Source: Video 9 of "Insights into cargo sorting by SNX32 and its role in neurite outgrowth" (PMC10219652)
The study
The authors study SNX32, a protein of the sorting nexin SNX-BAR family, and ask what it does in the traffic of membrane proteins inside cells, including neuronal and glial cell lines. One protein they follow is Basigin (BSG), a transmembrane protein of the immunoglobulin superfamily.

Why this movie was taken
It uses shRNA to repeat a test first done with siRNA. Live mouse neuroblastoma cells (Neuro2a) carry doxycycline-inducible BSG tagged with pHluorin (green), a pH-sensitive GFP that is bright at neutral pH and dim in acidic compartments. They are filmed by TIRF microscopy, which lights only a thin layer next to the coverslip. Three panels, left to right: shc002 (non-targeting control shRNA), shSNX32#4 and shSNX32#6 (two different shRNAs against SNX32). Doxycycline was added about 13 h before imaging. The caption gives a frame every 3.3 s for 1 min; the printed clock runs from 00:00 to 00:19 with no unit, so its match to real time is unsure. Scale bar 10 µm.

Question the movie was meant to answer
How does the pHluorin-BSG signal at the cell surface compare between the control and the two SNX32 shRNA conditions?

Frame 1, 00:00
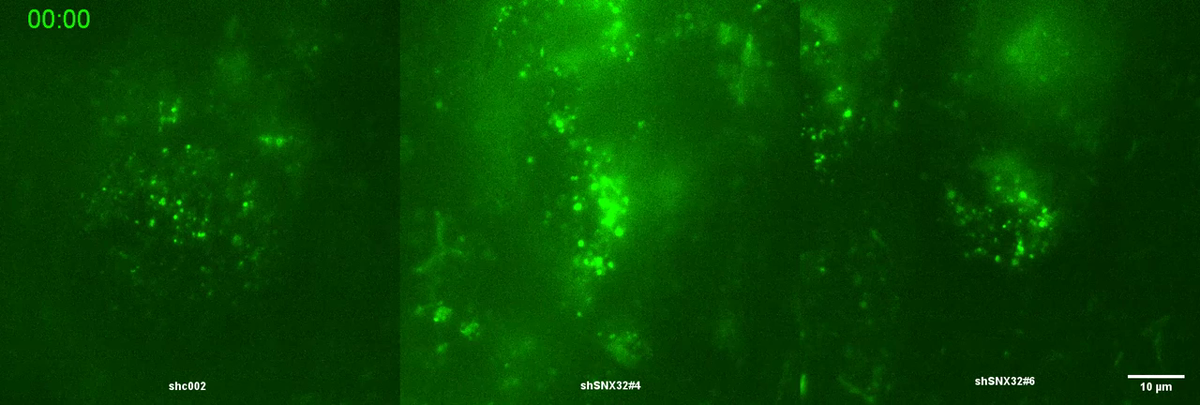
These Neuro2a cells are shuttling Basigin (BSG) between the plasma membrane and endosomes. In other cells, BSG enters largely by clathrin-independent endocytosis and is often recycled to the surface rather than degraded. SNX-BAR proteins bind and curve endosomal membrane, helping form the tubules that carry such cargo away; the experiment asks whether BSG needs SNX32 for this return. If the pHluorin faces the lumen, as its design implies, it is quenched in acidic endosomes and brightens when a carrier fuses with the plasma membrane and opens to the neutral medium.

At the start, the control cell holds BSG in many small, mostly separate puncta spread across its footprint. In the shSNX32#4 field, BSG lies in larger, brighter spots, many merged into a dense cluster, with diffuse haze around them. The shSNX32#6 cell gathers its puncta into a more compact patch. Knockdown has thus not simply erased the signal near the coverslip, but BSG looks more clustered, perhaps because carriers accumulate without being delivered. Bright spots could be surface patches or weakly acidic vesicles just beneath the membrane, and brightness also depends on induced expression and cell attachment, so one frame cannot measure surface delivery; appearing or dispersing spots would be more informative.

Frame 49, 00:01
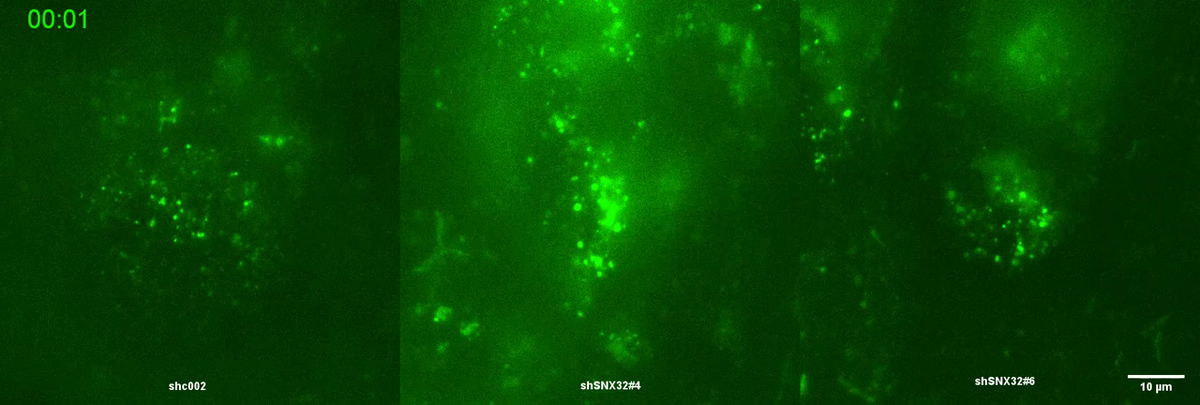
BSG stays largely where it was in all three conditions, so most of it is held in lasting structures, but the control cell shows one rapid arrival. At one side of its field of puncta a second BSG spot lights up within a few images, about 1 µm from a standing spot, and the two draw together into one elongated signal. No halo widens around it. A carrier entering the thin layer beside the coverslip and meeting another vesicle is therefore likelier than BSG freed into the plasma membrane, though fusion with BSG held in place would look similar.

In the shSNX32#4 cell, a large BSG spot at the lower edge of the dense cluster moves steadily inward by somewhat under 1 µm while isolated spots nearby hold still, so this is not drift of the whole cell. That suits an endosome moving within a crowded or tethered group, though a sliding surface patch is possible. The clustering in both knockdown fields remains, compatible with stalled carriers but not evidence of blocked delivery.

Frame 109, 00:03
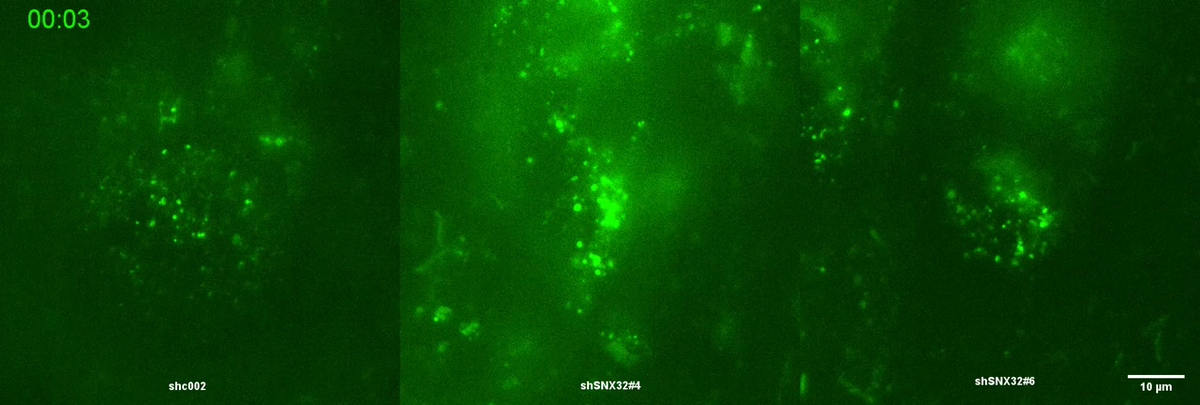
BSG remains mostly in long-lived structures, but a bright BSG spot in the upper group of the shSNX32#4 field disappears within about three images while its neighbours persist. Loss at one site alone is not bleaching; the vesicle probably left the thin layer by the coverslip or acidified enough to quench its pHluorin. Small BSG structures can thus still be removed or quenched after SNX32 depletion.

At the lower edge of the dense cluster, the large spot followed earlier travels a further 0.8 µm or so inward and becomes hard to separate from the cluster. Probably an endosome is docking against or being packed among others; overlapping light from separate vesicles would look the same, so fusion is not shown.

The pair of control spots that came together now forms one compact signal, again either two vesicles in contact or one. A thin, branched BSG-bearing structure beside the shSNX32#4 cell dims slightly in its stem and one arm, as a fine protrusion lifting from the coverslip or a retracting tubule might. The compact shSNX32#6 patch keeps its pattern.

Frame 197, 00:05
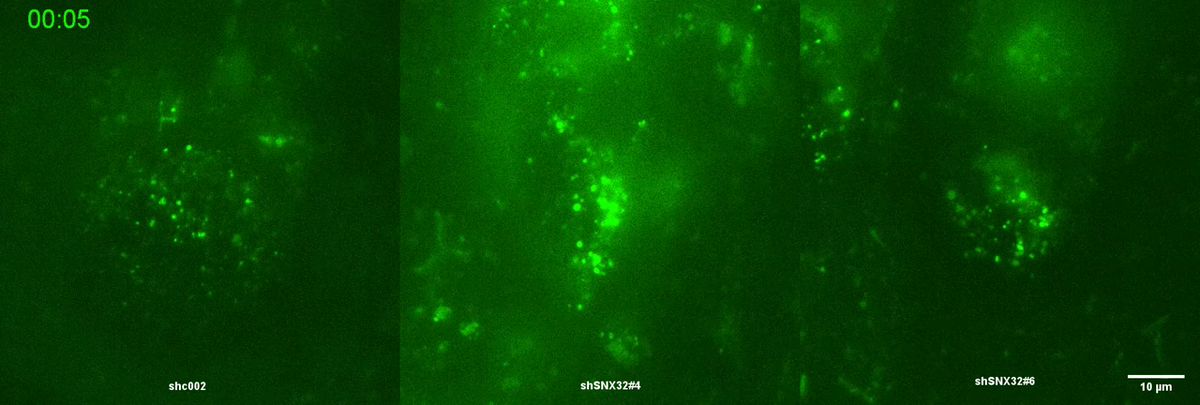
Most BSG stays parked in long-lived structures, and the movements that do occur are short ones around the dense cluster of the shSNX32#4 cell. The large spot at its lower edge creeps roughly another 0.5 µm inward over the first half of the interval and then stops. Just beyond the cluster's lower group, a small BSG spot travels nearly 1 µm toward it and brightens as it goes. Both look like endosomes settling into a crowded or tethered group, which would slow rather than abolish their movement; the spot that brightens has probably also come closer to the coverslip.

At the margin of the control cell, a faint BSG punctum drifts slowly inward and stays dim for most of the interval. It may be a carrier a little above the illuminated layer.

The main stem of the thin branched structure goes on fading, faster than stable puncta do. A fine protrusion lifting out of the evanescent field is probably the simplest explanation, though a retracting or acidifying tubule would also dim. The shSNX32#6 patch rearranges only slightly. No flash spreads sideways, so fusion remains undetected even in the control.

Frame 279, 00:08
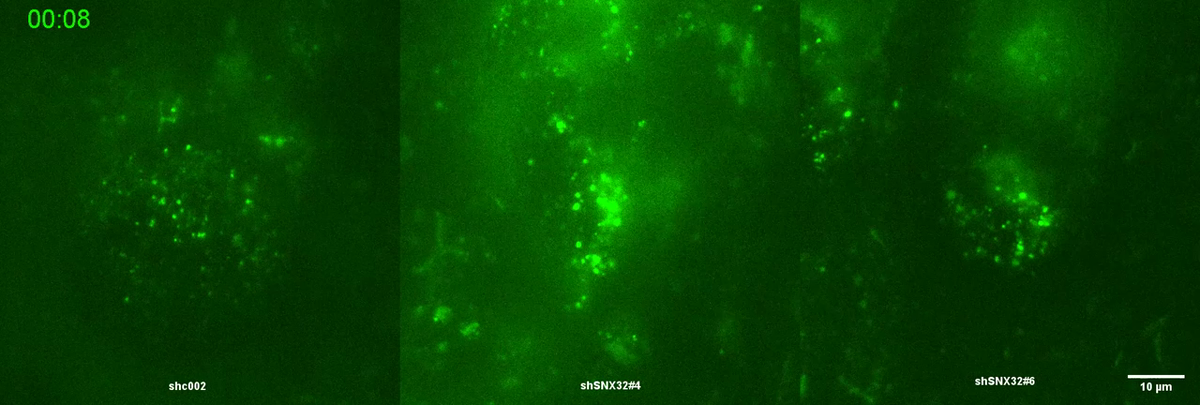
The control cell gains a BSG punctum at its margin: the faint spot that had been drifting inward brightens about threefold, moves a further 0.8 µm or so, and is still bright at the end of the interval. It stays compact with no halo around it. The likeliest reading is a carrier moving into the thin layer beside the coverslip. Because it was visible and moving before it brightened, its lumen was probably not strongly acidic; in other work, pHluorin in acidic vesicles is too dim to show docking [PMC7930027]. A rise in lumenal pH, or fusion with BSG held together afterwards, remains possible.

In the shSNX32#4 cell, a small BSG spot beside one of the large round spots also brightens and shifts slightly away from it. That could be a vesicle separating from its neighbour or one coming nearer the coverslip. Arrivals near the membrane therefore occur with and without SNX32 depletion.

The dense cluster keeps its outline, the compact shSNX32#6 patch its pattern, and the fading of the branched structure pauses. These long-lived structures suit tethered endosomes or stable surface patches.

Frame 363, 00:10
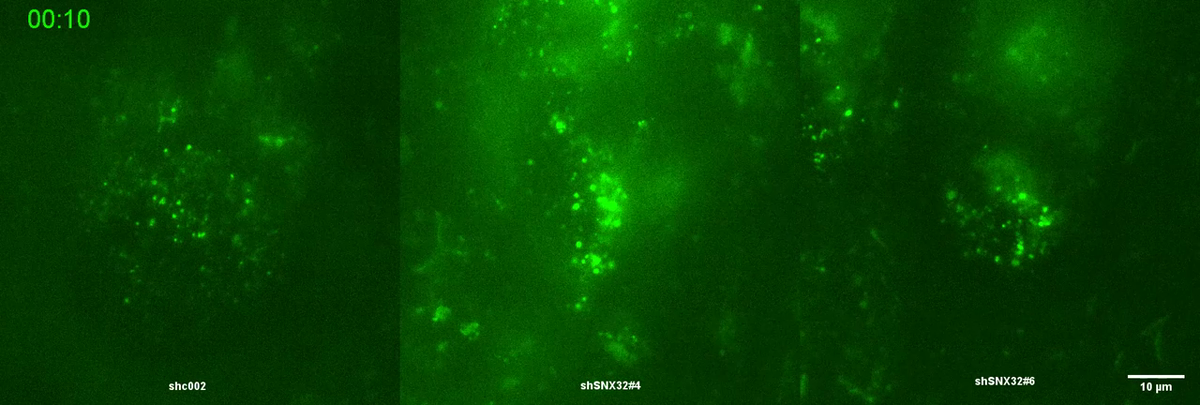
BSG is lost from one small site in the control cell: a punctum near the side of its field vanishes within a few images, while the punctum that recently brightened at the cell margin stays. Loss in place without a halo fits a vesicle withdrawing from the coverslip or acidifying. Small BSG structures in the control therefore come and go among longer-lived ones.

In the shSNX32#4 cell, the round spots flanking the dense cluster, roughly 1 µm across, keep their places. The brightest are recorded at the top of the display range, so a modest change in lumenal pH or depth could pass unseen, and their steady look does not show that they are neutral. At the cluster's lower edge, one crowded spot becomes clearer as the signal beside it weakens, small enough to reflect shifts in vesicle height rather than separation.

The stem of the fine branched structure resumes a slight fading but remains visible, compatible with a thin protrusion near the limit of the illuminated layer. The shSNX32#6 patch stays compact, so the conditions still differ in where BSG sits, while its rate of delivery remains untested.

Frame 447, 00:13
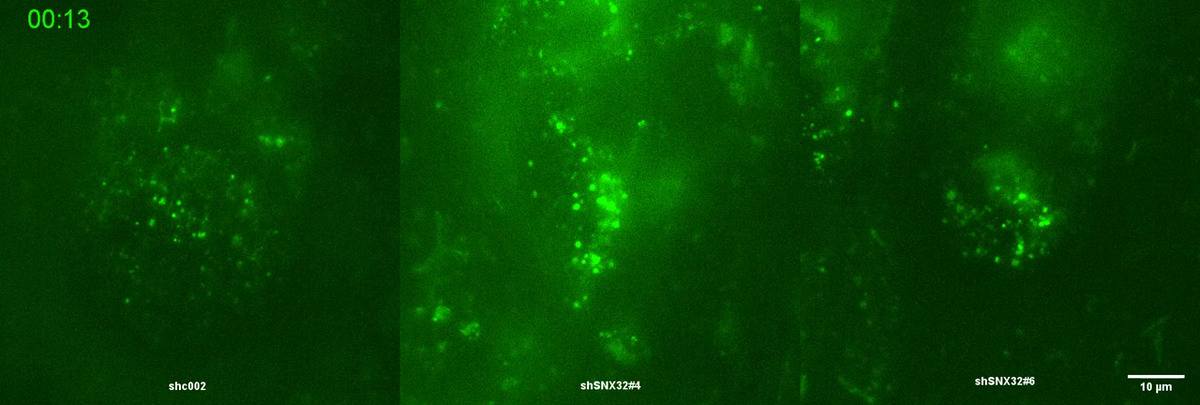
BSG puncta arrive and depart in this interval, in control and knockdown cells alike. In the shSNX32#4 cell, a small punctum appears in the sparse region about 5 µm from the isolated spot beside the dense cluster. It emerges late and over several images, in place, so it did not slide in along the membrane. Probably a carrier has risen into the thin layer next to the coverslip, or its pHluorin has been relieved of acid. It stays compact rather than flaring and spreading, which favours a vesicle near the membrane, although BSG held together after fusion would look similar.

A fainter punctum strengthens at the edge of the compact shSNX32#6 patch and stays. In the control cell the reverse happens: a bright spot at the edge of the field of puncta loses about two thirds of its brightness in place, far more than stable spots nearby. Withdrawal from the coverslip or acidification would do this, whereas bleaching would dim its neighbours equally.

SNX32 depletion thus does not stop all BSG from approaching the surface, but such single events give no rate. The clusters and most other puncta persist.

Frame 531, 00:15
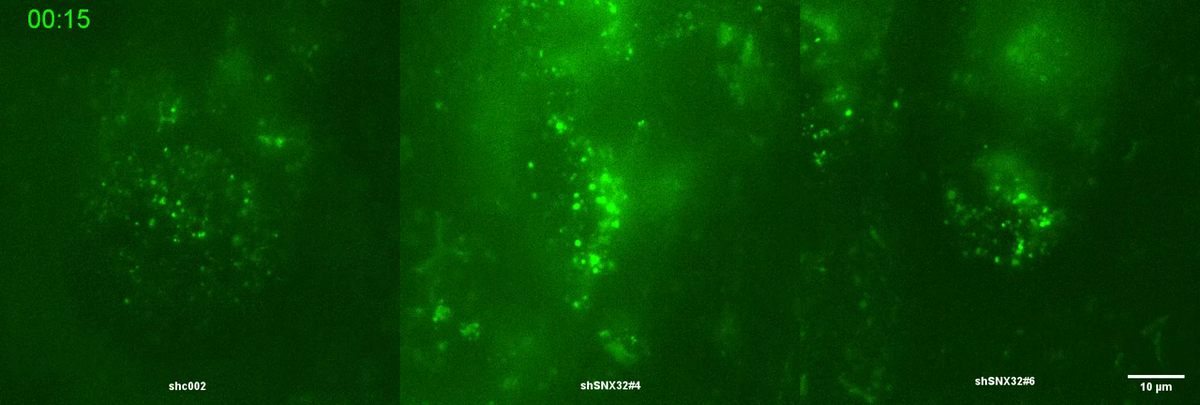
The BSG punctum that recently appeared in the shSNX32#4 cell stays for most of this interval, brightening a little further before it starts to dim at the end. It remains in place and compact, so it was not a passing carrier caught for one image; a vesicle held near the membrane fits best. The isolated spot about 5 µm away brightens by roughly a third over the same period, probably because it has settled closer to the coverslip or its lumen has become less acidic.

A small BSG spot beside the lower group of the same cell does the opposite, vanishing in about two images while the spots around it persist. Such a selective loss suits a vesicle leaving the illuminated layer or quenching by acid. At the upper end of the dense cluster a spot brightens slightly and then dips, but it is close to the top of the display range.

A BSG spot also draws away from its tight group in a neighbouring shSNX32#6 cell, by about 1 µm. The large round spots, the compact shSNX32#6 patch and most control puncta keep their places. Nothing spreads sideways, so fusion remains unresolved.

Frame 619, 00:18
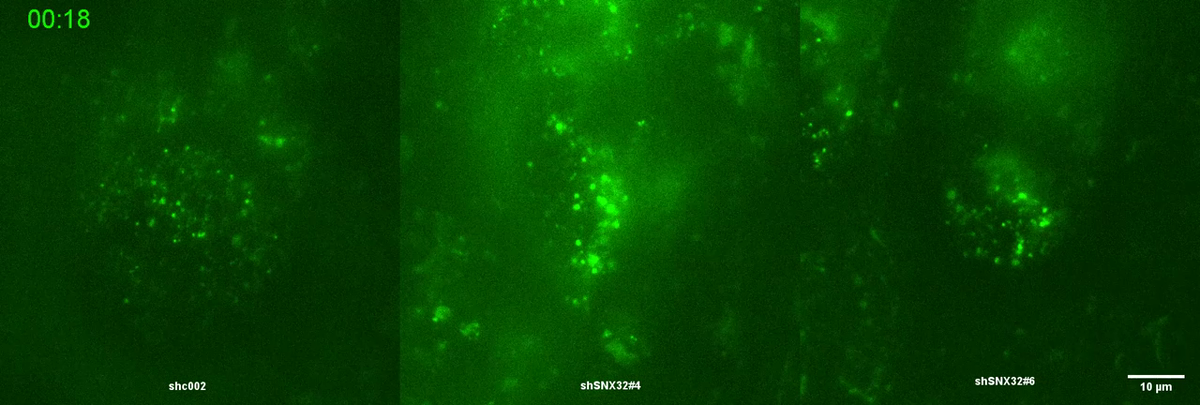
BSG leaves small sites in the shSNX32#4 cell while new puncta appear in the control. In the shSNX32#4 cell, the punctum that had stayed through the previous interval fades into the background over the first few images of this one, and another small spot nearer the cluster dims too. The isolated spot also falls by about a third, but only back to its usual level, and remains plainly visible. Fading in place without a halo fits vesicles withdrawing from the coverslip, or endosomes acidifying and quenching pHluorin; gradual dispersal of BSG from a surface patch is also possible. Stable puncta hardly dim over the same time, so bleaching is not enough.

In the control, one punctum appears within a few images among the scattered spots, and another strengthens next to a bright elongated structure. Both are compact and still present at the end, so they are probably carriers that have reached the layer near the membrane and paused.

The large spots and the dense cluster persist, as does the compact shSNX32#6 patch. Small BSG structures seem to turn over faster than large ones with or without SNX32 depletion; the few events do not give a comparative rate.

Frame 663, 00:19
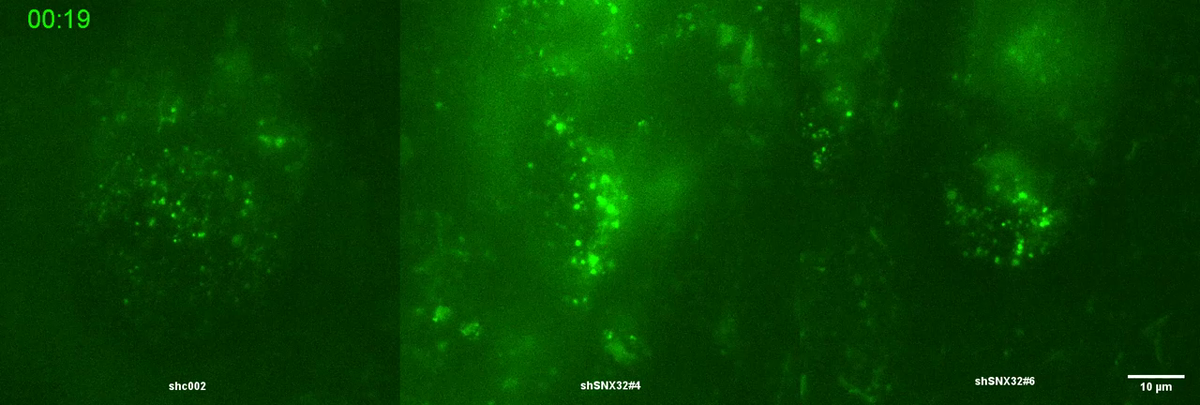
Most BSG holds its place as the movie ends, and the changes are again confined to small sites. In the control cell, a spot at the edge of the field of puncta loses about half its brightness, probably by moving away from the coverslip or acidifying, while its neighbours stay. In the shSNX32#4 cell, the dense cluster and its round flanking spots stay fixed, and one spot in a small separate group shifts or is replaced by a brighter neighbour. A small paired BSG spot in the sparse region dims slightly and its two lobes become harder to separate, which probably reflects small shifts of vesicles rather than their fusion.

Over the whole recording, the control cell keeps BSG in scattered puncta, while the two knockdown fields keep it in brighter or more compact groups. That would fit BSG held in endosomes that export it poorly without SNX32, but differences in expression, attachment or cell shape remain possible. Small puncta arrived and left in control and knockdown cells alike. Neither knockdown field shows an obvious loss of signal near the coverslip, and fusion was not resolved even in the control, so a recycling defect is neither shown nor excluded here.

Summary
Basigin (BSG) cycles between the plasma membrane and endosomes, and SNX-BAR proteins help form the tubules that return such cargo. The pHluorin tag reports BSG in neutral surroundings near the coverslip, either on the surface or in weakly acidic vesicles.

From 00:00 to 00:19 most BSG stayed in long-lived structures: scattered puncta in the control, brighter crowded spots in shSNX32#4, and a compact patch in shSNX32#6. In the shSNX32#4 cell one large spot moved about 2 µm inward, then stopped between 00:03 and 00:05, and the dense cluster slowly resolved into single spots. Small puncta came and went in control as well as knockdown cells. The control gained a spot that joined a neighbour (00:00–00:01), one that drifted in and brightened (00:05–00:08) and two more near 00:16, and lost others (about 00:09 and 00:13). The shSNX32#4 cell lost a spot near 00:03, gained one at 00:13 that faded by about 00:16, and lost another near 00:15. No flash with lateral spread, the sign of a fusing carrier, was seen. About 66 distinct images are shown, too many for one every 3.3 s in 1 min, so speeds are uncertain.

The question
The movie answers this only partly. Throughout, the shSNX32#4 field is brightest, with more diffuse signal, and shSNX32#6 has brighter puncta than the control in a smaller footprint, though a neighbouring cell has looser spots. Neither knockdown shows a loss of signal near the coverslip. In the companion siRNA movie (Video 8) the order is reversed: the scrambled control is bright and crowded and the SNX32 knockdown sparse and dim, as its caption states. Crowding is therefore not peculiar to knockdown, and brightness varies between fields.

This does not show that surface BSG is normal or raised. Spots could be endosomes, and induced expression, attachment, cell number and perhaps display scaling differ between fields. With so few cells and no resolved fusion, a recycling defect is neither shown nor excluded.

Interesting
1. The shRNA and siRNA movies rank control and SNX32 knockdown oppositely. Differences in induction or in the cells filmed probably contribute, and bright spots may be weakly acidic endosomes rather than surface BSG. I am confident of the reversal in these movies, not of its cause. A brief acidic wash should quench only surface pHluorin, and ammonium chloride would reveal acidic stores. Many cells, normalised to total BSG, and rescue with shRNA-resistant SNX32 would test the cause.

2. Small puncta turn over beside lasting large spots with or without SNX32 depletion. Carriers may come and go while a larger store is held back. Confidence is moderate that turnover occurs, low that its rate differs. Faster TIRF with event counts per area and a pH-insensitive tag on BSG would separate movement from acidification.

3. BSG marks a fine branched structure beside the shSNX32#4 cell. Its stem loses about 60% of its signal over the movie and two arms about a third or more, while stable puncta lose about 16%, so bleaching alone is not enough. It is probably a protrusion leaving the coverslip; a retracting tubule is less likely. Confidence is moderate to low. A membrane dye or actin marker with combined TIRF and widefield imaging would tell.

